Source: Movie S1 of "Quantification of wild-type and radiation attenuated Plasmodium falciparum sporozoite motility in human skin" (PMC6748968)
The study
The authors inject live Plasmodium falciparum sporozoites, the stage dissected from mosquito salivary glands, into pieces of human abdominal skin left over from surgery. They film them and measure individual tracks with custom software, comparing untreated with radiation-attenuated parasites.

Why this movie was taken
It is the example of the untreated (wild-type, not irradiated) group. The sporozoites express GFP (green). The injected fluid also contained yellow-green fluorescent 500 nm latex particles to help find the injection site. After injection the site was biopsied, sliced through the centre, mounted in medium and imaged within 30 min, at 37 °C. It is a single confocal plane (no z-stack, 40x objective), so objects can leave or enter the plane. One panel; 400 frames at about 1.7 s each, about 11 min in all. No clock or scale bar is visible in the two frames seen. The paper does not identify the larger, dimmer green structures.

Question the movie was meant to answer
How do untreated sporozoites behave in human skin over time, in terms of position, path, direction and speed?

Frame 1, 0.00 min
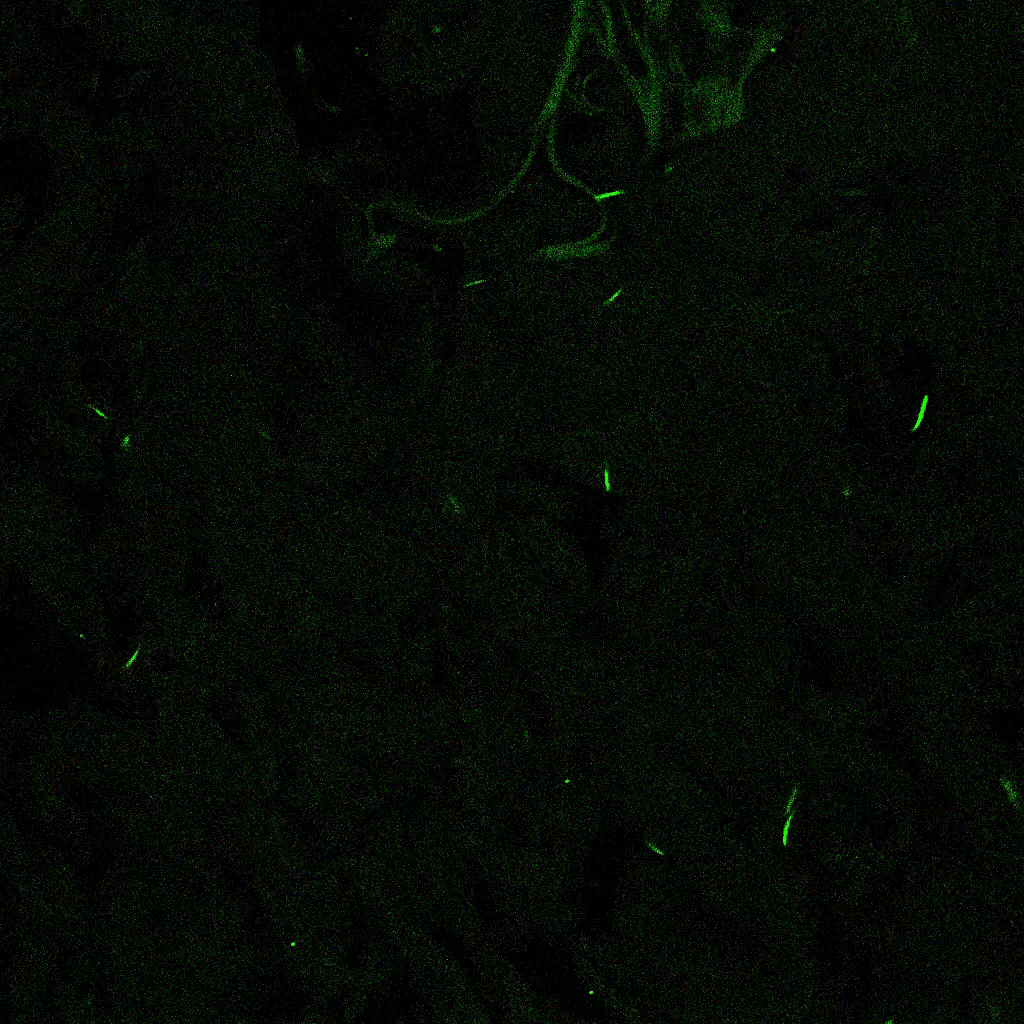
Plasmodium falciparum sporozoites, the stage a mosquito deposits in skin, have been injected into human dermis, where in an infection they must cross the matrix and enter a blood vessel to reach the liver. Work on sporozoites in general shows that they glide without cilia or much shape change: an actin-myosin motor beneath the membrane pulls surface adhesins such as TRAP rearward, driving the cell forward at roughly one to two micrometres per second (PMC12884444). Their curved bodies favour circling on flat glass, whereas tissue reshapes their paths (PMC4594146). This explant keeps the dermal architecture but lacks blood flow, so the movie tests how unirradiated parasites move through human matrix.

At the start, about a dozen or more GFP-expressing sporozoites, some very faint, lie dispersed as slender, straight or gently curved rods with no shared orientation. Two lie nearly end to end, and another touches a wavy, branching strand. That strand and the neighbouring sheets are probably autofluorescent elastic or collagen fibres, though the paper does not identify them. Shorter or fainter rods are probably tilted or partly outside the single optical plane, so dimness need not mean poor health. The compact points are probably latex particles, or sporozoites seen end-on. One frame cannot show which parasites are gliding.

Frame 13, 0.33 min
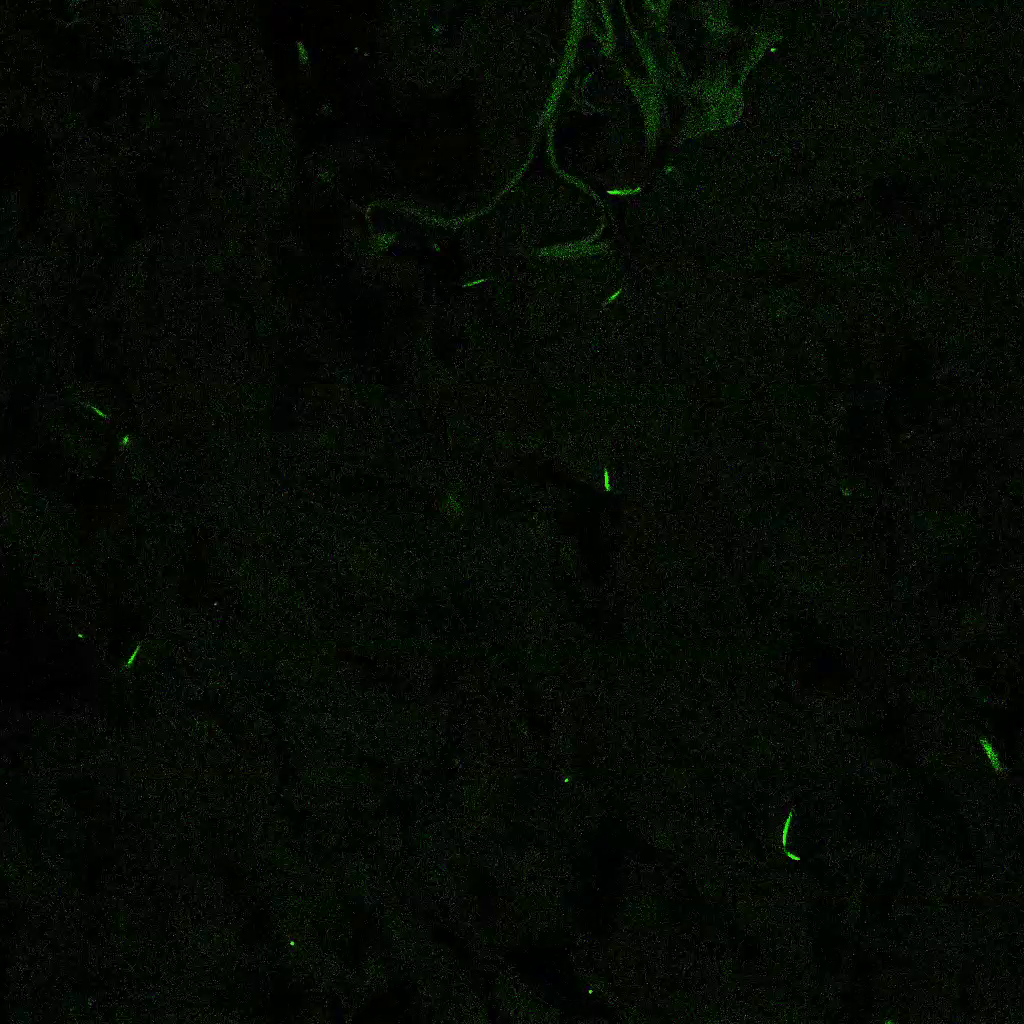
Some of these sporozoites are gliding while others stay put, so motor activity differs between cells in the same tissue. Near the elastic-looking strand, one parasite advances by less than a body length, leaving the strand and bending slightly. In the end-to-end pair, the rear cell slides alongside its stationary neighbour and fades; a short segment then appears beyond the neighbour's tip, turned aside, probably the same cell coming back into the plane and rounding that tip.

The bright parasite toward the right shortens from its rear while its front end barely advances, then vanishes over about 15 s. It is probably diving through the plane, its body following the front along one path. A faint parasite at the right edge of the field barely moves, then advances nearly a body length in the last few seconds and brightens, suggesting stop-and-go gliding.

At least five others hold position, perhaps paused, trapped or damaged; 20 s cannot tell which.

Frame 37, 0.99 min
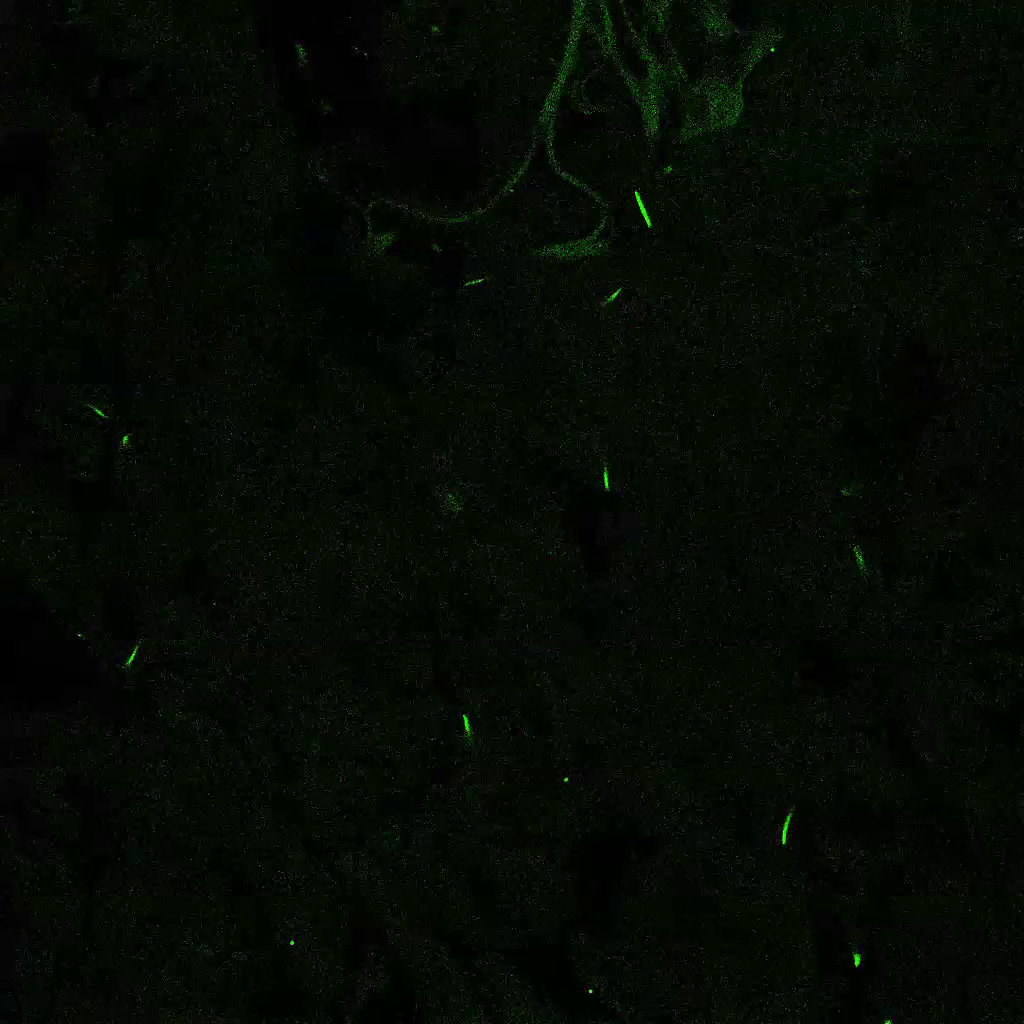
The motile sporozoites are now travelling persistently, while at least six others have held position for a full minute and are therefore probably trapped, inactive or damaged rather than briefly paused. The cell that was at the right edge of the field glides about six body lengths inward in 40 s along a gently bent path. Assuming a typical 11 µm body, that is about 1.5 to 2 µm per second, as expected of the actin-myosin motor. It dims partway without stopping, so it is probably dipping out of the plane and returning.

The parasite that rounded its stationary neighbour leaves it behind and curves away. It fades, then probably reappears farther along the arc as a compact bright spot, seen steeply tilted.

Beside the elastic-looking strand, one sporozoite hooks its body and reverses heading by nearly 180° within about 10 s, so it can turn within about a body length here. It then shortens and vanishes as a nearly full-length body glides off in another direction. Both are visible together for about 10 s, so they are two cells. Another parasite surfaces below the centre of the field in the last seconds.

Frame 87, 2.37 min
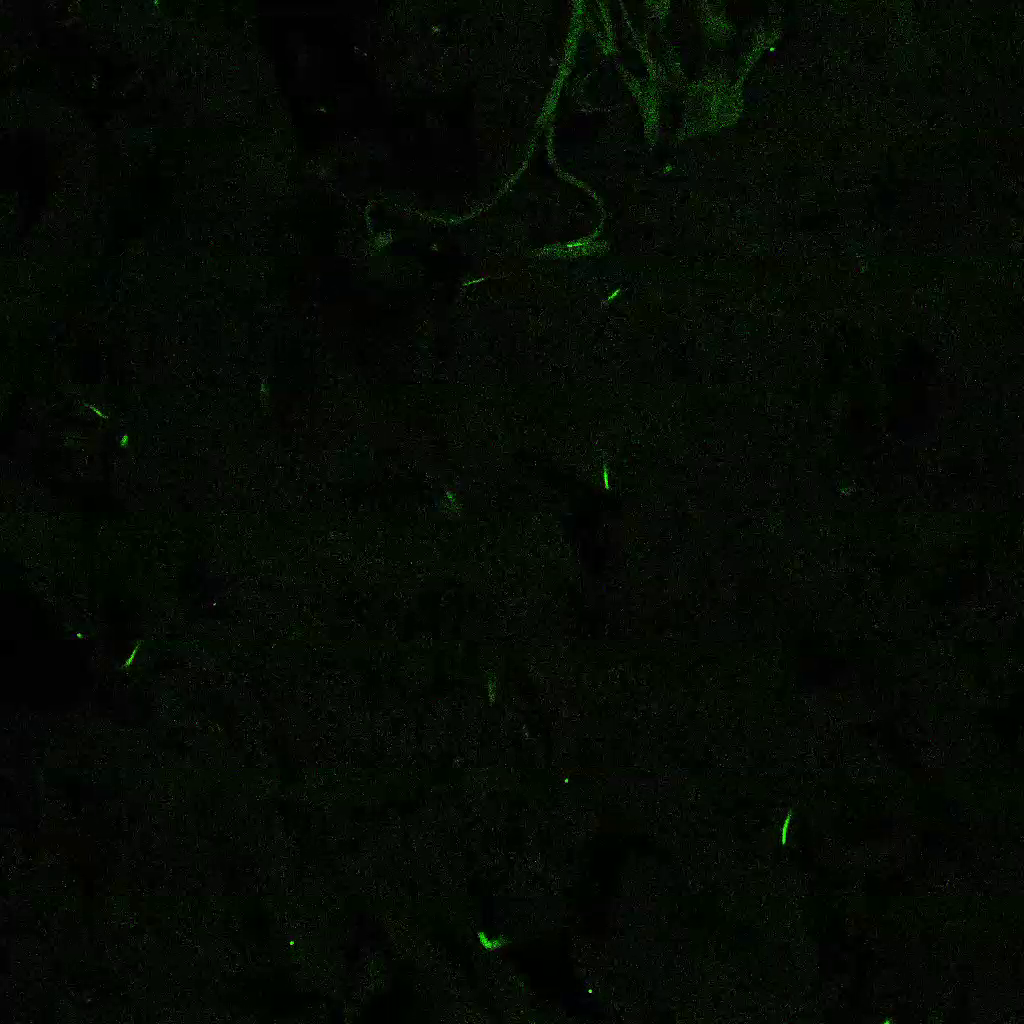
Gliding in this skin is three-dimensional and obstacle-shaped: motile sporozoites repeatedly leave the optical plane while new ones surface in it. The bright parasite beside the strand glides away from it for about four body lengths in 40 s, roughly 1.2 µm/s if a body is 11 µm. It then dims to a faint smear that keeps going on nearly the same heading, so it is still gliding just outside the plane. The cell from the field's right edge continues nearly the opposite way and vanishes too, so the paths share no common heading, arguing against drift or flow.

Two other parasites bend sharply. One surfaces below the strand, folds into a U and disappears; a rod later lying on the strand's end may be the same cell. Another surfaces farther from the strand, slows to about half its speed and kinks beside a dark gap, probably deflected by matrix. Such flexing means my opening remark about "little shape change" understated how far tissue bends these cells.

At least six sporozoites have still not moved after 2.4 min, making trapping, inactivity or damage likelier than a brief pause.

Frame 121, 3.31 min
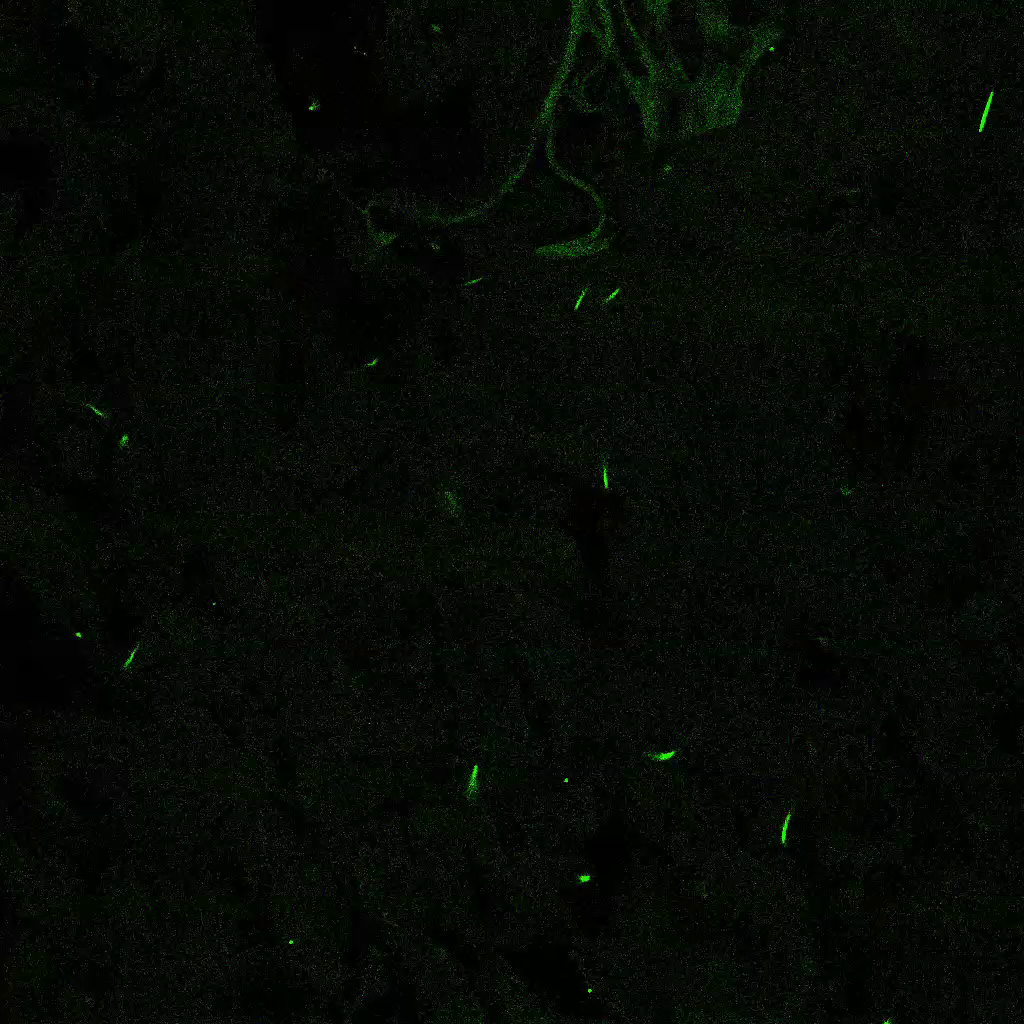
The motile sporozoites are switching between gliding and near-arrest, so speed varies within single cells as well as between them. A faint parasite below the tissue centre creeps less than a body length in about 30 s, then brightens, covers roughly one body length in 10 s (about 1 µm/s) and slows again. It probably meets uneven matrix resistance or engages its adhesins intermittently.

The rod on the strand's end leaves it; a rod appearing just below within 20 s is probably the same cell, which then stays put for nearly 40 s beside a stationary neighbour.

The kinked cell straightens out of its bend and fades; a brighter body farther along may be it resurfacing. Another parasite enters at the far edge of the field, swinging its axis while covering over two body lengths in 10 s, about 2.5 µm/s.

The faint smear left by the parasite that had glided away from the strand creeps on at about 0.7 µm/s, then sharpens beside a dark gap toward the right. It vanishes at the gap's margin within 20 s, probably diving. Slower gliding and a shallow depth change thus occur in one cell.

At least six others remain immobile after 3.3 min, whereas the pauses seen here last well under a minute.

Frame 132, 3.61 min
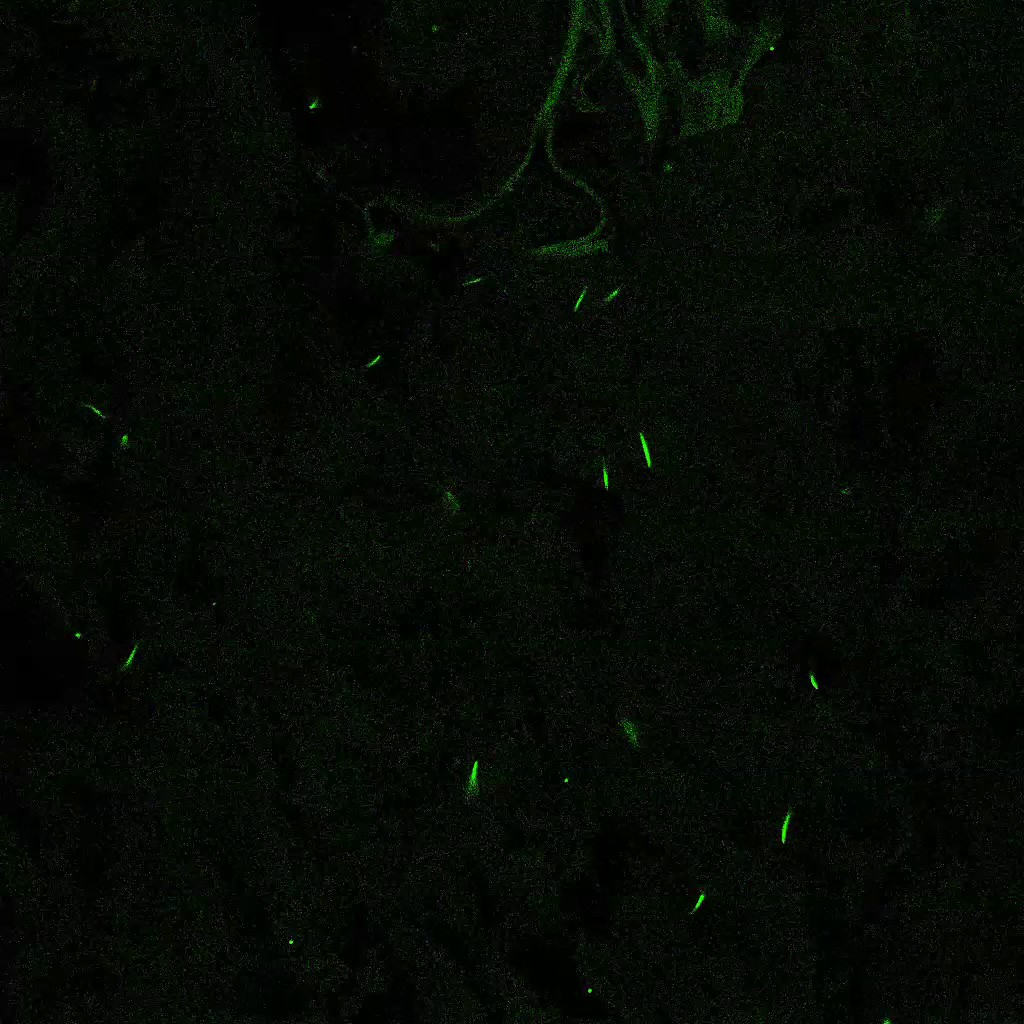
Gliding sporozoites keep moving when they leave this plane, so in-plane tracks capture only part of their journeys. The fast cell from the far edge of the field covers about two body lengths in 7 s while fading, then slows to about 1 µm/s (assuming an 11 µm body) but travels on as a faint smear. A compact bright body farther from the strand shrinks and vanishes in place, so it was probably a parasite seen end-on rather than a latex particle. Nearby, a curved parasite swings into a new heading and dims as it slows.

Other cells surface: one emerges above the stationary parasite at the central dark gap, lengthens to a full body and advances about 1 µm/s. At the right-hand gap, a short segment appears about one body length from where a parasite dived some 13 s earlier, so it may be that cell coming up again; the link was not seen. Another surfaces lower in the field.

The cell thought to have left the strand has now stayed still for almost a minute, so my statement that pauses last well under a minute was too strong: brief immobility cannot be equated with damage.

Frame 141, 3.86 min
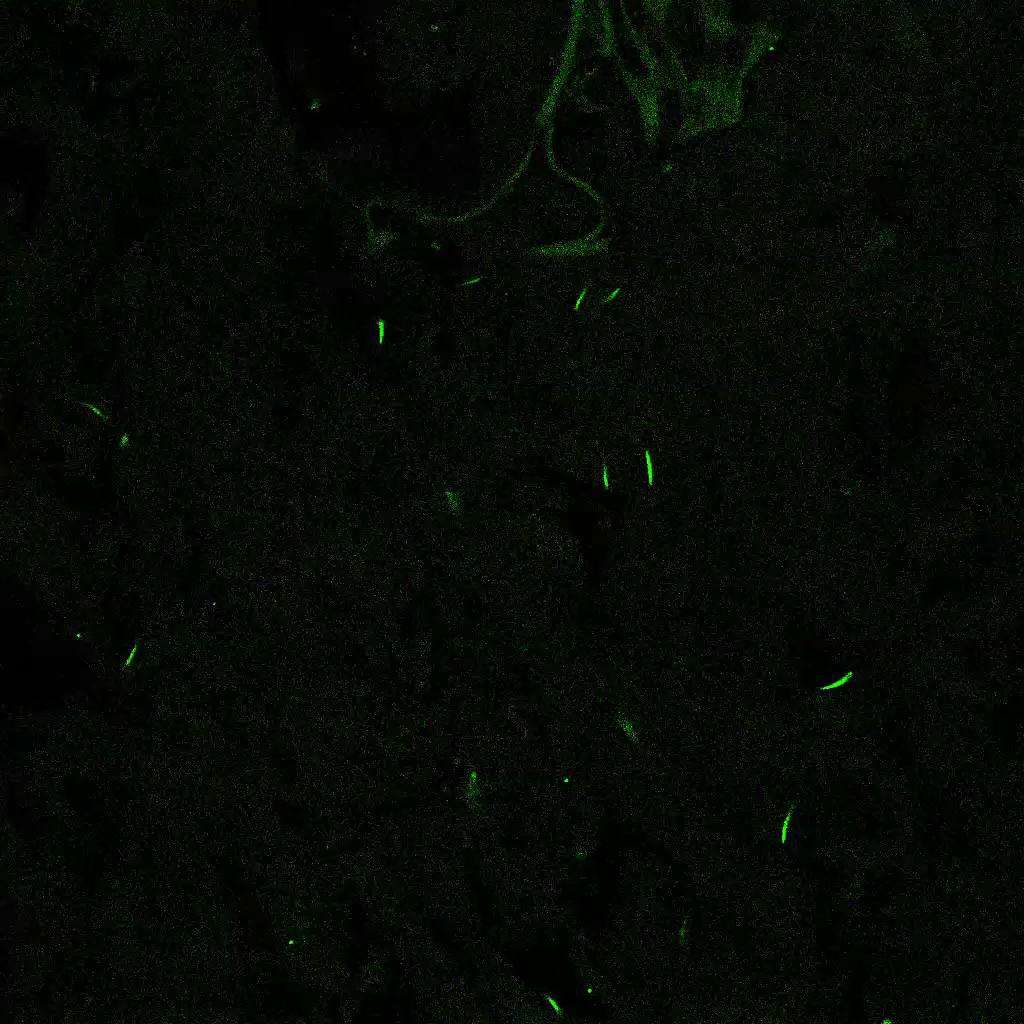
Two sporozoites are steering through curves by flexing as they glide, while a third nearly arrests. Beside the dark gap toward the right of the tissue, a short segment lengthens into a full body, bends into a hook, then opens into a shallow arc as its heading changes by roughly 90°. Its front advances about one body length in 15 s, near 0.8 µm/s. The rear follows the front around the bend, so the parasite is probably guided by the gap's margin, although its natural curvature may help.

Below the strand's left end, another parasite hooks, straightens and glides toward the strand at similar speed, then shortens, probably tilting. By contrast, the newcomer at the central dark gap slows from about 1 µm/s to almost nothing, as though it meets resistance or loses traction.

The fast cell from the field's edge bends inward and keeps going as a faint smear, near 1.4 µm/s, so its dimming was not an arrest. A parasite that had been nearly still lower in the field fades abruptly in the last few seconds, probably slipping out of the plane; another dims while creeping on, and one surfaces nearby. The pair below the strand's right end remains still.

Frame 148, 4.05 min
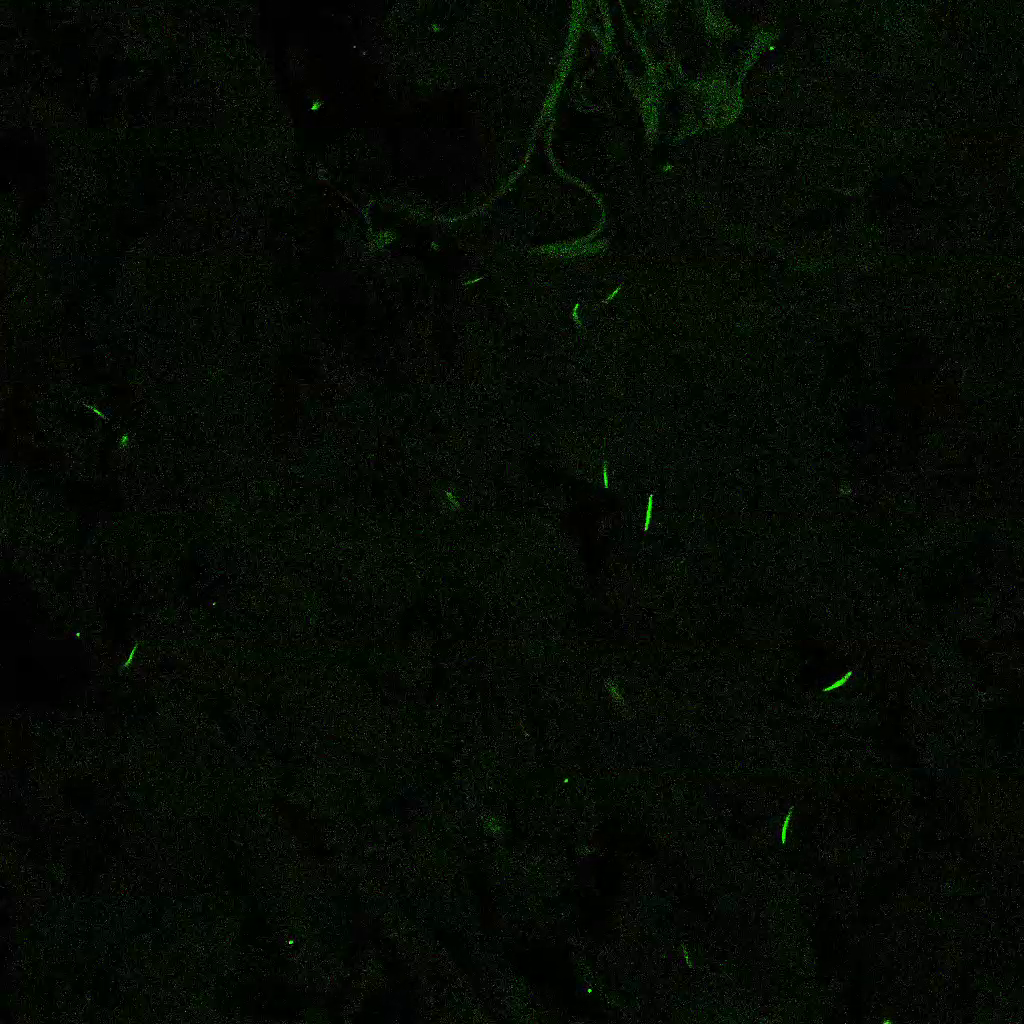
Sporozoites here are restarting after pauses, so a motionless cell may still be capable of gliding. In the pair below the strand's right end, one parasite that had stayed put for more than a minute kinks into a hook and slides away from the strand by about half a body length, while its neighbour stays still. Whether matrix tension or adhesion had held it is unknown. This weakens my inference that long immobility points to damage.

The nearly arrested parasite beside the central dark gap holds for another few seconds, then surges more than a body length along the gap's margin in about 8 s, near 1.6 µm/s, and slows again. The parasite that faded abruptly lower in the field also moves off, as a dim smear at somewhat under 1 µm/s, so it left by gliding rather than by a plunge in place. The fast cell from the field's edge holds about 2 µm/s, still just off-plane. Such bursts fit intermittent traction or local obstruction, but the frames cannot separate these.

Conversely, the parasite that curved at the right-hand gap has almost stopped. The one heading toward the strand shortens from its rear to a point and vanishes within 7 s, supporting a steep dive along its own path.

